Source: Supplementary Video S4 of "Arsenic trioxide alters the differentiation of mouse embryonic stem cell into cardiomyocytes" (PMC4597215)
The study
The authors differentiate R1 mouse embryonic stem cells into cardiomyocytes through embryoid bodies (hanging drops, then plated) over 15 days, with the vehicle NaOH (control) or 0.1, 0.5 or 1.0 µM arsenic trioxide present throughout. They examine marker genes, sarcomeric proteins, connexin 43 and contractile properties.

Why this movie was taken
It belongs to a set of four videos used to examine the contractile activity of the cultures. The caption gives no condition; from the order (four videos, four conditions) this is probably the 1.0 µM culture, but that is unsure. Videos for motion analysis were recorded at day 15 in a Nikon BioStation IM at 37 °C and 5% CO2; this one is presumably from that stage. Single greyscale transmitted-light view, with no fluorescent marker, labels, clock or scale bar. Frame interval and scale are not given; many of the 675 frames are duplicates.

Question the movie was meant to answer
Do the cells in this culture show contractile movement, and if so, where in the field, how often and how strongly?

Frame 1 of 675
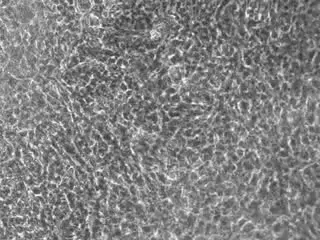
The cells here are the outgrowth of a plated embryoid body, probably at day 15, and have grown into a dense, continuous sheet in which few single cells can be picked out; contrast comes from refraction at cell edges. Such cultures normally mix cardiomyocytes with fibroblast-like, endothelial and other cells, and shape alone cannot tell them apart here. Some cells are drawn out into parallel, elongated bundles, while much of the remaining sheet looks compact and cobbled, so the tissue has at least local alignment.

In known cardiomyocytes, an action potential opens L-type calcium channels, the entering calcium triggers release from the sarcoplasmic reticulum, and calcium on troponin lets myosin pull on actin until calcium is pumped away. Connexin 43 gap junctions pass the excitation on, so coupled cells shorten together and tug on passive neighbours. Immature stem-cell-derived cardiomyocytes often pace themselves.

Arsenic trioxide, probably present at 1.0 µM, could reduce beating by limiting cardiomyocyte formation, sarcomere assembly, coupling or ion-channel function; movement alone would not separate these. The sheet is confluent and shows no widespread rounding or detachment, so there is no obvious mass death, but a single frame cannot show whether any cell is contracting.

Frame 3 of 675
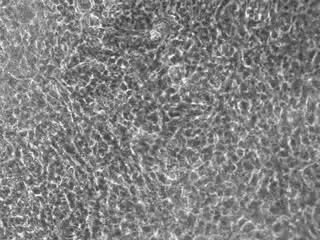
The sheet shows no clear contraction between these two frames: the elongated bundles, the compact cobbled cells and the junctions between them keep their positions to within a few hundredths of a cell width. Only a faint, patchy change runs in a diagonal strip through the compact cells. It is too weak to call shortening, though it could be the start of a movement. Any cardiomyocytes present are therefore either relaxed between beats, with calcium low and myosin held off actin, just beginning to shorten, or not beating at all, and these possibilities cannot be told apart yet.

The interval is only two frames of unknown duration, and the frames may be duplicates, so this near-stillness says little about beat rate and is not evidence that arsenic has silenced the culture. It does provide a near-resting reference: a later beat should appear as neighbouring cells moving together and then returning close to these positions, whereas cell migration would be a slow displacement without recoil.

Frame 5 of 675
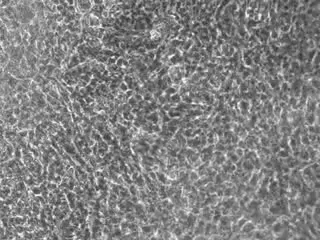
A group of compact cells contracts weakly at frame 5. Patches along a diagonal strip of the sheet are pulled together toward its middle, while the elongated bundles beside it and the rest of the sheet stay put. The displacement is small, about 4% of a cell width at most, but it is shared by neighbours and has a common inward direction, which flicker in edge contrast would not produce.

Cardiomyocytes are therefore probably present in this strip, and calcium has risen enough for their myosin to shorten some sarcomeres against the stiff, attached neighbours. Cells at both ends of the strip move in the same frame, so excitation probably spreads between them, although passive tugging through junctions and matrix could contribute. One small movement is not yet a rhythm. It could be a weak beat or a stronger one caught at its start or end, and it does not show what arsenic does here.

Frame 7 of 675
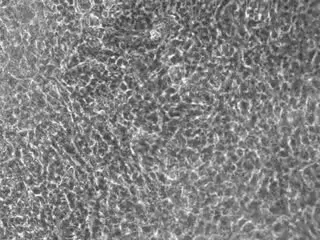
The contracting strip of compact cells relaxes. The patches drawn inward at frame 5 are back at their resting positions by frame 7, reversing the earlier movement, while the elongated bundles and surrounding sheet have not moved. Contraction followed by recoil within a few frames is what a twitch should do: calcium is pumped back into the sarcoplasmic reticulum, cross-bridges let go, and stretched neighbours and matrix restore the cells to length. Migration or focus drift would not reverse so quickly.

The tissue has thus completed one small beat-like cycle, so this culture is probably not silent. A single cycle gives no rate, and with the frame interval unknown its duration in seconds is unknown too. The smallness could reflect few cardiomyocytes, weak sarcomeres or a beat caught off its peak. It does not point to arsenic in particular.

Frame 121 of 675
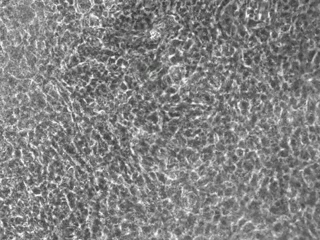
The strip of compact cells beats repeatedly over this stretch. Its cells are pulled inward strongly near frames 45, 63, 73, 93 and 105, weakly near 35 and 113, and recoil within about two to four frames each time. By frame 121 they are relaxed. The same cells move in the same direction on every beat, by up to about 7% of a cell width, while the elongated bundles below the strip and the tissue beyond it hardly move.

This repeated site and pattern point to a local cardiomyocyte syncytium with its own pacemaker. Neighbouring beats are about 10 or 20 frames apart, so some cycles are either dropped by the tissue or fall between recorded images, especially as the frames include duplicates. Frames 7 to 19 are nearly identical, so the apparent early pause may lie in the recording. Full recoil after each beat leaves the cell borders where they were, so the sheet at frame 121 looks unchanged although it has been contracting. The attachments evidently bear this cyclic load without tearing or cell loss.

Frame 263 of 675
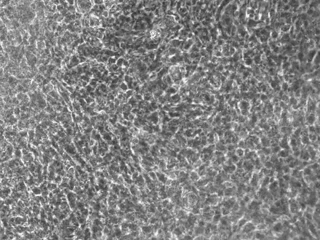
The cardiomyocyte strip settles into its most regular run so far, contracting about every 8 to 10 frames from frame 133 to 209, through nine successive beats. Some are strong and some weak, and each is followed by recoil. After a pause it contracts again near frames 247 and 257, the second weakly, and it is relaxed at frame 263. The elongated bundles and the outer sheet again stay still, so the force is contained within the strip and its immediate margin.

Evenly spaced beats in the same cells, moving in the same pattern, indicate a stable pacemaker coupled to a fixed group of myocytes. The weaker beats may be smaller contractions, or may be imaged just off their peak because a beat lasts only a few frames. The pause from about 211 to 245 could be a true rest in pacemaking, but the recording is nearly frozen for part of it, so missed beats are as likely. The preserved architecture again argues against extensive cell loss. The rhythm shows that excitation, calcium release and some working sarcomeres are present, without saying whether arsenic has altered them.

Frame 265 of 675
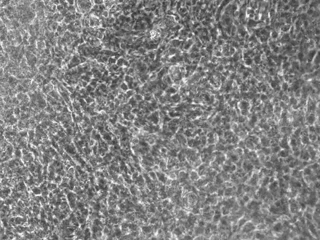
The cardiomyocyte strip contracts strongly at frame 265, one of the largest beats so far. Across about a fifth of the field, compact cells at one end of the strip move toward the middle while those at the other end are drawn back toward them, by up to about 7% of a cell width. The curved borders and ring-like outlines change because their cells are shortening and shifting. The middle of the strip is compressed by roughly 2%, and cells along its margin are slightly stretched. The elongated bundles stay still.

This arrangement distinguishes the active cells from passive ones: shortening is concentrated in the core, where myosin pulls on actin, and the rim is stretched through junctions and shared matrix. Both ends of the strip move in the same frame, so excitation crosses it faster than these frames resolve, as expected if gap junctions couple the cells, although mechanical pulling must also contribute. The small excursion shows that the force barely moves the surrounding sheet. Whether that reflects few myocytes, poor sarcomeres or stiff neighbours is not visible here.

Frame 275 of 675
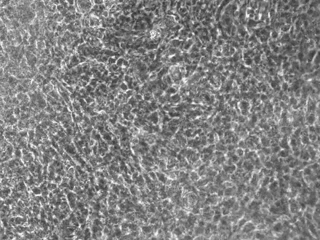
The cardiomyocyte strip relaxes and then rests. The compact cells drawn inward at frame 265 are almost fully back by frame 267 and hold steady to frame 275, so the changed borders and ring-like outlines early in this interval are the release of that beat. The elongated bundles remain still throughout.

Relaxation within about two frames means that calcium is cleared and cross-bridges detach quickly compared with the roughly ten frames between successive beats, leaving most of each cycle as rest. Elastic recoil of the stretched rim and matrix probably helps return the cells. A beat at the usual spacing would have fallen near frame 275, but none is seen by then. The pacemaker may have skipped or delayed a cycle, or the beat may have fallen between recorded images. The full return to rest shows no sustained contracture, and it does not indicate whether arsenic limits the force.

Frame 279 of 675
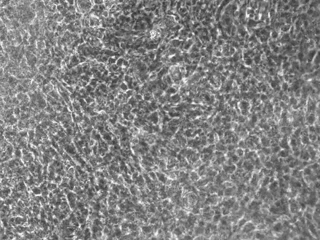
The cardiomyocyte strip stays relaxed. The compact cells, the rounded clusters among them and the elongated bundles keep their positions to well within 1% of a cell width, with no inward pull and no recoil.

The strip has now been quiet since its release at frame 267, longer than the usual ten-frame spacing, so one beat is missing. Pauses of about twice the normal spacing have occurred before, which fits a pacemaker whose impulses sometimes fail to excite the group, or a brief beat that fell between recorded images. Calcium is presumably low and myosin off actin in the meantime. The stillness is the resting phase of a beating tissue and gives no new information about arsenic.

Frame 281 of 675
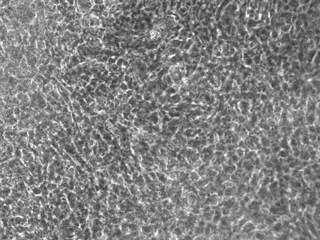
The cardiomyocyte strip is still at rest: its ring-like outlines and short curved borders keep their shape and spacing, and the elongated bundles neither shorten nor shift. The pause since the strong beat at frame 265 now exceeds one usual interval.

Two frames, possibly duplicates, cannot tell a skipped beat from one missed by the recording. The stable resting position shows that the strip holds no lasting shortening between beats, and nothing here bears further on sarcomeres, excitation or arsenic.

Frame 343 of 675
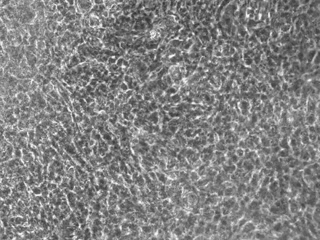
The cardiomyocyte strip resumes beating and then falls largely quiet again. It contracts at frame 285, strongly at 297 and weakly near 335, with recoil each time, and is relaxed at frame 343. The gap before 285 is about twice the usual ten-frame spacing, whereas that between 297 and 335 is nearly four times as long. Only a short part of the longer gap is nearly frozen, so either the pacemaker truly slows or fails to capture here, or several brief beats fell between recorded images.

The elongated bundles and the tissue away from the strip have not moved, and the strip returns to the same resting positions, so attachments and resting tension are stable. Separately, in non-beating tissue above the rounded cluster, a small bright streak has become slightly stronger. It changes slowly and does not follow the beats, so it is probably a gradual change in cell shape or thickness there. The missing beats might reflect poor excitation or coupling, but the movie does not link them to arsenic.

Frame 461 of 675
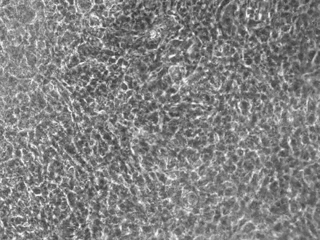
The cardiomyocyte strip beats strongly again over this interval. It contracts near frames 345, 357, 385, 395, 415 and 445, with the beats at 385 and 395 among the largest, and is relaxed again at frame 461. The same compact cells converge each time by up to about 7% of a cell width, and the bundles stay still. The spacings, mostly near 10, 20 or 30 frames, fit a steady rhythm in which some cycles are absent, although nearly frozen stretches in the recording could hide several of them.

Beats as strong as the early ones show no fatigue, loss of contractile cells or build-up of resting tension over the sampled time. The contraction still stops at the strip's margin, so the surrounding cells are probably not contractile or not excited with it. Above the rounded cluster, the streak of brighter tissue has strengthened slightly further without displacement, probably through slow change in cell thickness or shape. The cause of the missing cycles, including any role for arsenic, is not shown.

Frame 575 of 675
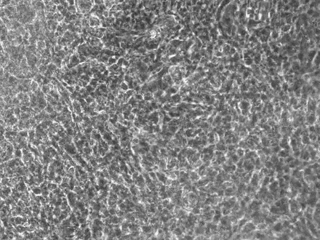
The cardiomyocyte strip keeps beating, contracting clearly near frames 465, 473, 493, 521, 531, 539 and 561 and weakly near 503 and 513, then relaxing before frame 575. Most spacings are again about 8 to 10 or 20 frames, so its rhythm is maintained, and the direction and extent of the inward pull are the same as before. Beat size varies from one cycle to the next, either because shortening differs or because a movement lasting only a few frames is often imaged off its peak.

The resting organisation is otherwise unchanged, and the elongated bundles hold their length. Beside the rounded cluster, at the edge of the beating strip, a slender oblique outline is now somewhat more continuous than before. It changes over many beats and does not recoil, so it is probably a cell process extending or thickening, although a small change in focus could also reveal it. The sheet thus combines fast, reversible contraction with slow, local remodelling, and neither can be ascribed to arsenic.

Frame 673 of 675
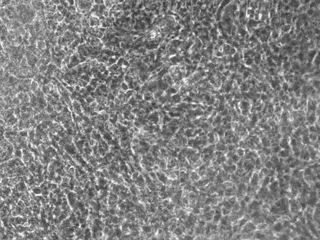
The cardiomyocyte strip is still beating late in the movie, contracting near frames 583, 621, 641 and 650, with a weak movement near 601, and it is relaxed again at frame 673. The beats near 583 and 641 are comparable with the early ones, so contraction has not faded. The spacing is wider around 601, where beats are weak or missing, and returns to about ten frames near 641 to 650.

For the movie's question, contractile movement is present. It is confined to one diagonal strip of compact cells, about a fifth of the field; it repeats about every ten frames or a multiple of that; and it moves cells by less than a tenth of their width. The elongated bundles and the rest of the sheet do not take part. A small, weak but coupled group of cardiomyocytes is the simplest explanation, perhaps with few myocytes, disordered sarcomeres or stiff passive neighbours limiting the movement. Calcium imaging and sarcomere staining could separate these. Arsenic could act at any of these steps, but the uncertain condition and single field leave its role unproven.

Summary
The embryoid body outgrowth is a confluent sheet in which one group of compact cells beats throughout the movie. In a beating culture, an action potential raises calcium, myosin shortens the sarcomeres, gap junctions spread the excitation, and attached neighbours move and recoil. Here a diagonal strip covering about a fifth of the field does this, from beside the upper end of the elongated bundles through the middle of the sheet to the compact cells on the far side. On each beat its two ends are drawn toward the middle, the core is compressed by about 2%, and the margin is slightly stretched. The cells then return to their resting positions, usually within two to four frames. The elongated bundles and the rest of the sheet stay almost still.

Beating begins with a weak contraction at frame 5, runs regularly from 133 to 209, and continues to about frame 650 without loss of strength. Frames 7, 121, 263, 275–281, 343, 461, 575 and 673 all fall in the resting phase, so comparing only those frames hides the beats. The kymograph's straight bands do not argue against beating, because its line runs just outside the strip.

Slower change also occurs. The kymograph band that brightens is a streak in non-beating tissue; it is strongest at about frames 365 to 560 and then partly fades, probably through change in cell shape or thickness.

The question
Yes, there is contractile movement. Where: only in the diagonal strip. How often: beats are spaced at about 9.8 frames or multiples of it, and about 40 of the 69 cycles expected at that spacing show a visible beat. The missing cycles may be true pauses or beats lost between recorded images, because the file contains near-duplicate stretches and only alternate frames were examined. The frame interval is unknown, so no rate in hertz can be given. How strongly: weakly, with cells moving by up to about 7% of their width. In the three companion videos most or all of the field moves, with local displacements at least about twice as large, and their beats are spaced at about 12 to 14 frames. If magnification and frame rate are the same, this culture beats in the smallest area, most weakly and most often.

If this is the 1.0 µM culture, that pattern agrees with a later study in the same cell system, where 72 h at 1.0 µM raised beat frequency but lowered contraction force and contractility, with disorganised sarcomeres [PMC8633008]. That exposure was shorter and later than here. One field of uncertain condition cannot show that arsenic is the cause.

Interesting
First, both ends of the strip move in the same frame. Confidence is high for the synchrony at this frame interval and moderate that electrical coupling explains it, because passive pulling also moves neighbours. Fast calcium or voltage imaging, with and without a gap-junction blocker, would separate them.

Second, the contraction stops sharply at the margin of the strip. The still cells may be non-myocytes, such as fibroblast-like cells in the aligned bundles, or myocytes that are not excited or cannot shorten. Confidence is high for the boundary and low for cell identity. Staining the same field for troponin T, α-actinin, vimentin and connexin 43, with calcium imaging during electrical pacing, would test this.

Third, the missing cycles resemble a steady pacemaker with intermittent failure to excite the group. Confidence is low, because frame duplication could produce the same gaps. A recording with a known, fast frame rate would decide it.

Fourth, a slender oblique outline beside the rounded cluster becomes more continuous by about frame 575. A cell process may be extending at the edge of the beating strip. Confidence is low to moderate, because a small focus change could also reveal an existing process. Timed z-stacks with a membrane label would separate these.

